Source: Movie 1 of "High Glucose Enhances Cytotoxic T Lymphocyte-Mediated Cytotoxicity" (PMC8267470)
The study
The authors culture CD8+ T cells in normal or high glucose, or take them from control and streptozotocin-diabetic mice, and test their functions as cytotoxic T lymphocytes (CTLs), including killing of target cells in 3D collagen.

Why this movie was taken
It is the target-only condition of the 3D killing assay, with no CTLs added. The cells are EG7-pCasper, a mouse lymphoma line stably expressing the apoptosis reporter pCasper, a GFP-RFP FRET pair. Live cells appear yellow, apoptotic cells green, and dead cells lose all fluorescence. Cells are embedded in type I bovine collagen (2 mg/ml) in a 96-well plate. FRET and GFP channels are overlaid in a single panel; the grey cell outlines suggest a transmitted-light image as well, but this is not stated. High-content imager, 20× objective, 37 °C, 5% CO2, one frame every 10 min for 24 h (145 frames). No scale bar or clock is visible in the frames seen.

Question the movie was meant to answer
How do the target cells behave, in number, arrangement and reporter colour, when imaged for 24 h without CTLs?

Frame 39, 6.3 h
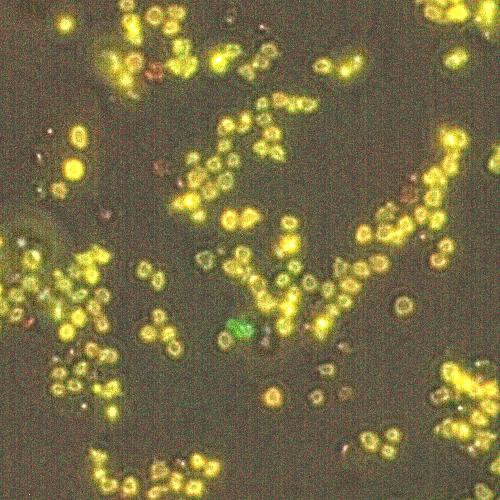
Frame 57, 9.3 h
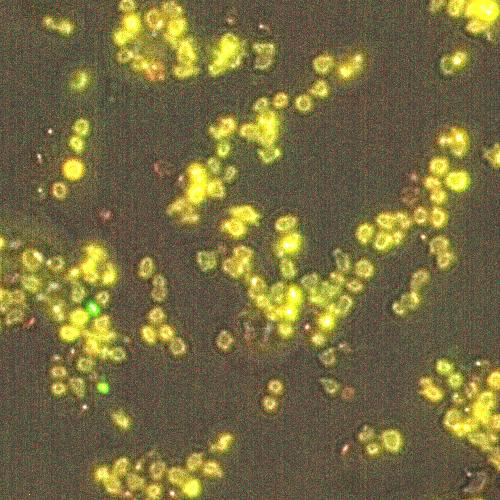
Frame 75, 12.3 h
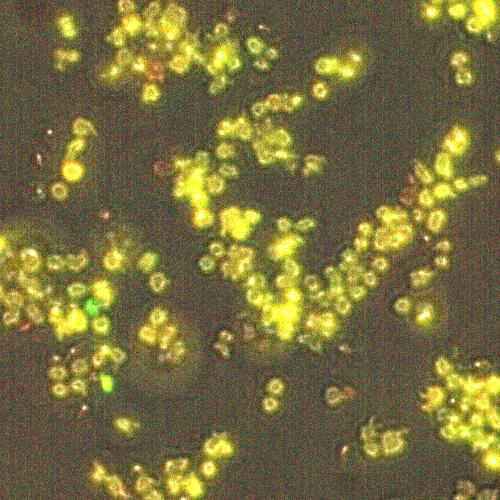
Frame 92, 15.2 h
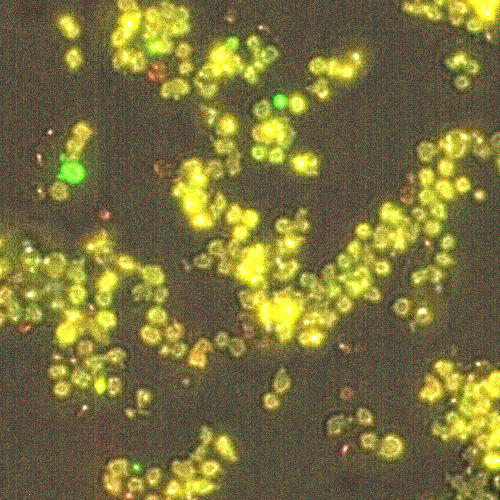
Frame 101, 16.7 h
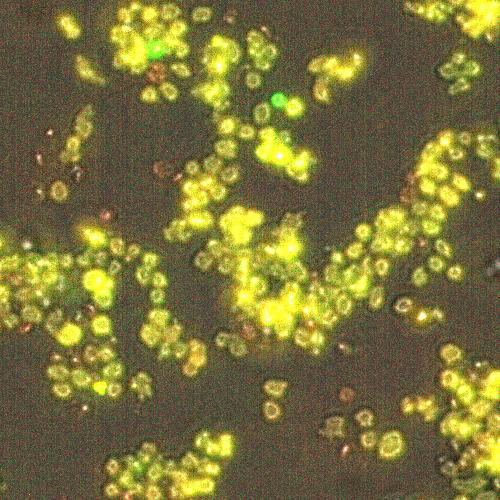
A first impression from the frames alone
Two daughters become one cell again, which grows into a giant and splits three ways. Seen: two daughters present by 5.7 h are replaced by one round cell by 6.7 h. It stays single, enlarges to about 1.7 times its mother's area and gives three cells at 18.0–18.3 h. Known: failed cytokinesis leaves extra centrosomes, which can produce multipolar spindles. Inference: an unprovoked tetraploid-to-multipolar sequence in the target line could generate aneuploid targets of unequal size. Nuclei and spindles are unlabelled.

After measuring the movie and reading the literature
Daughter cells rejoin, grow, then split three ways
In one film of mouse lymphoma cells, a cell divided in two, the halves merged again within about an hour, and some 11 hours later the enlarged cell split into three; one other cell clearly rejoined after dividing and a third may have.

In this target-only movie one cell divides, reverses the division and later divides three ways. The right cell of an isolated pair cleaves between frames 34 and 35 (5.5-5.7 h) into two round daughters, separate for six frames, and is a single round cell again at frame 41 (6.7 h). The mother carried 32-34 thousand signal units, the two daughters together 32-36 thousand, the single cell 35 thousand in a mother-sized area. A daughter lost from focus would not give that. The neighbouring cell divided at frame 49 and its daughters stayed two.

The rejoined cell grew, with noisy values, to 1.6-1.8 times the mother's area and 61 thousand units. At frame 109 (18.0 h) it was three-lobed and at 110-112 three bodies summing to 61 thousand, while the neighbour kept its own 19 thousand. The number three is a visual count; segmentation merged two of the products.

It is not unique in this field: clear reversal occurred in 2 of about 11 isolated divisions. The second cell split at frame 17, rejoined at 21, and turned apoptotic about ten hours later without dividing again. A third, at frames 112-118, is only possible: its signal rises from 33 to 43 thousand, and a small body appears alongside. The three-way split was seen in one cell. In Movie 2, none of about six divisions reversed; Movie 3 could not be scored. A brief one-frame overlap of another new pair (frame 129) shows that single frames can mislead; the named cell stayed single for 67.

The best reading is late cytokinesis failure, a furrow regressing before the daughters were cut apart. The bridge was not resolved. Tetraploidy, extra centrosomes, a tripolar spindle and aneuploid progeny are all untested, because nothing labels nuclei or spindles; two quick cleavages or a hidden fourth product remain possible.

The source paper, in the passages, Figure 3 and supplement text I read, says only that targets proliferated with little apoptosis. The biology is known: Hodgkin lymphoma sisters rejoin by furrow regression before abscission, and cells from spontaneous cytokinesis failure often divide multipolarly. What is new is the setting and the complete sequence in one cell. Two of eleven looks high beside the 0.3-0.4% in a check, but the cells were hand-picked from one field and Movie 2 speaks against a high general rate. Scoring all wells, with nuclear label and with less light or no collagen, would decide.

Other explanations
1. One daughter left focus or slid under the other (3%). Against: the single cell at 41-42 has the two-daughter signal in a mother-sized area and stays single for 67 frames. For: short overlap does occur in this movie; a just-divided pair elsewhere looked like one body at frame 129 and was two again at 131.
2. Third product was an arriving neighbour (5%). Against: group signal is 80-86k from frame 108 to 113, and the left neighbour keeps 19k.
3. Fusion of fully separated sisters, or engulfment of one by the other (5%). Not excluded directly: the bridge is not resolved. I did not count contacts between non-sisters, so I no longer use their lack of fusion as evidence.
4. Two quick bipolar cleavages, or a four-way split with two unresolved products (10%). Frame 109 looks three-lobed; the 10-min interval and merged segmentation leave this open.
5. Illumination, collagen or clone as the cause of failure: untested. The authors infer negligible phototoxicity from low apoptosis; division errors are not described in the passages read.

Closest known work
NEAREST OPENED: PMC4416800 (passages). In the Hodgkin line KMH2, 88% of cells divide successfully; some become binucleate when the furrow regresses while sisters are joined by a thin bridge. Same: unprovoked late re-fusion of sisters in a lymphoma. Differs: human Hodgkin line, DIC at higher rate, bridge seen.
PMC6721694 (passages): adherent human cancer lines; spontaneous cytokinesis failure 0.3-0.4%; 63.6% of such polyploid control MGC-803 cells then divided multipolarly. Same: failure, then multipolar division. It cites Shi et al. for the same order in HeLa.
PMC13047055 (passages): daughter re-coalescence and polyploidy in mouse ES cells with engineered fused chromosomes.
PMC5432067 (passages): restates Hodgkin sister re-fusion. PMC3870723 (Rengstl 2013) not opened.
Abstract openings only: PMC4891019, PMC5355243 (asbestos), PMC3382600 (confinement, multi-daughter division).
LEFT AS NEW: only the setting, one EG7-pCasper field in collagen, with the whole 1-2-1-3 sequence in one cell. One search on EL4/EG7 showed no paper on that line.

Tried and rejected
Focal loss and neighbour arrival: tested by integrated signal, not supported. Repeated frames, background change, saturation: do not explain the named cell. Re-fusion of the three products: overlap only, not claimed. Movie 2: 0 of about 6; Movie 3 not scorable. Case 3 segmentation failed in a check (no objects) and was redone in a check, where signal was not conserved and pre-division values swing from 32k to 54k with touching neighbours; downgraded to possible. One Movie 1 division (frame 43) has an uncertain late fate, as one daughter cannot be followed after about frame 69 beside an out-of-focus cell. My earlier wording that all three rejoined at a characteristic delay, and only between sisters, is withdrawn. The division count is a hand count, not a rate. Three separate products were not obtained by segmentation.

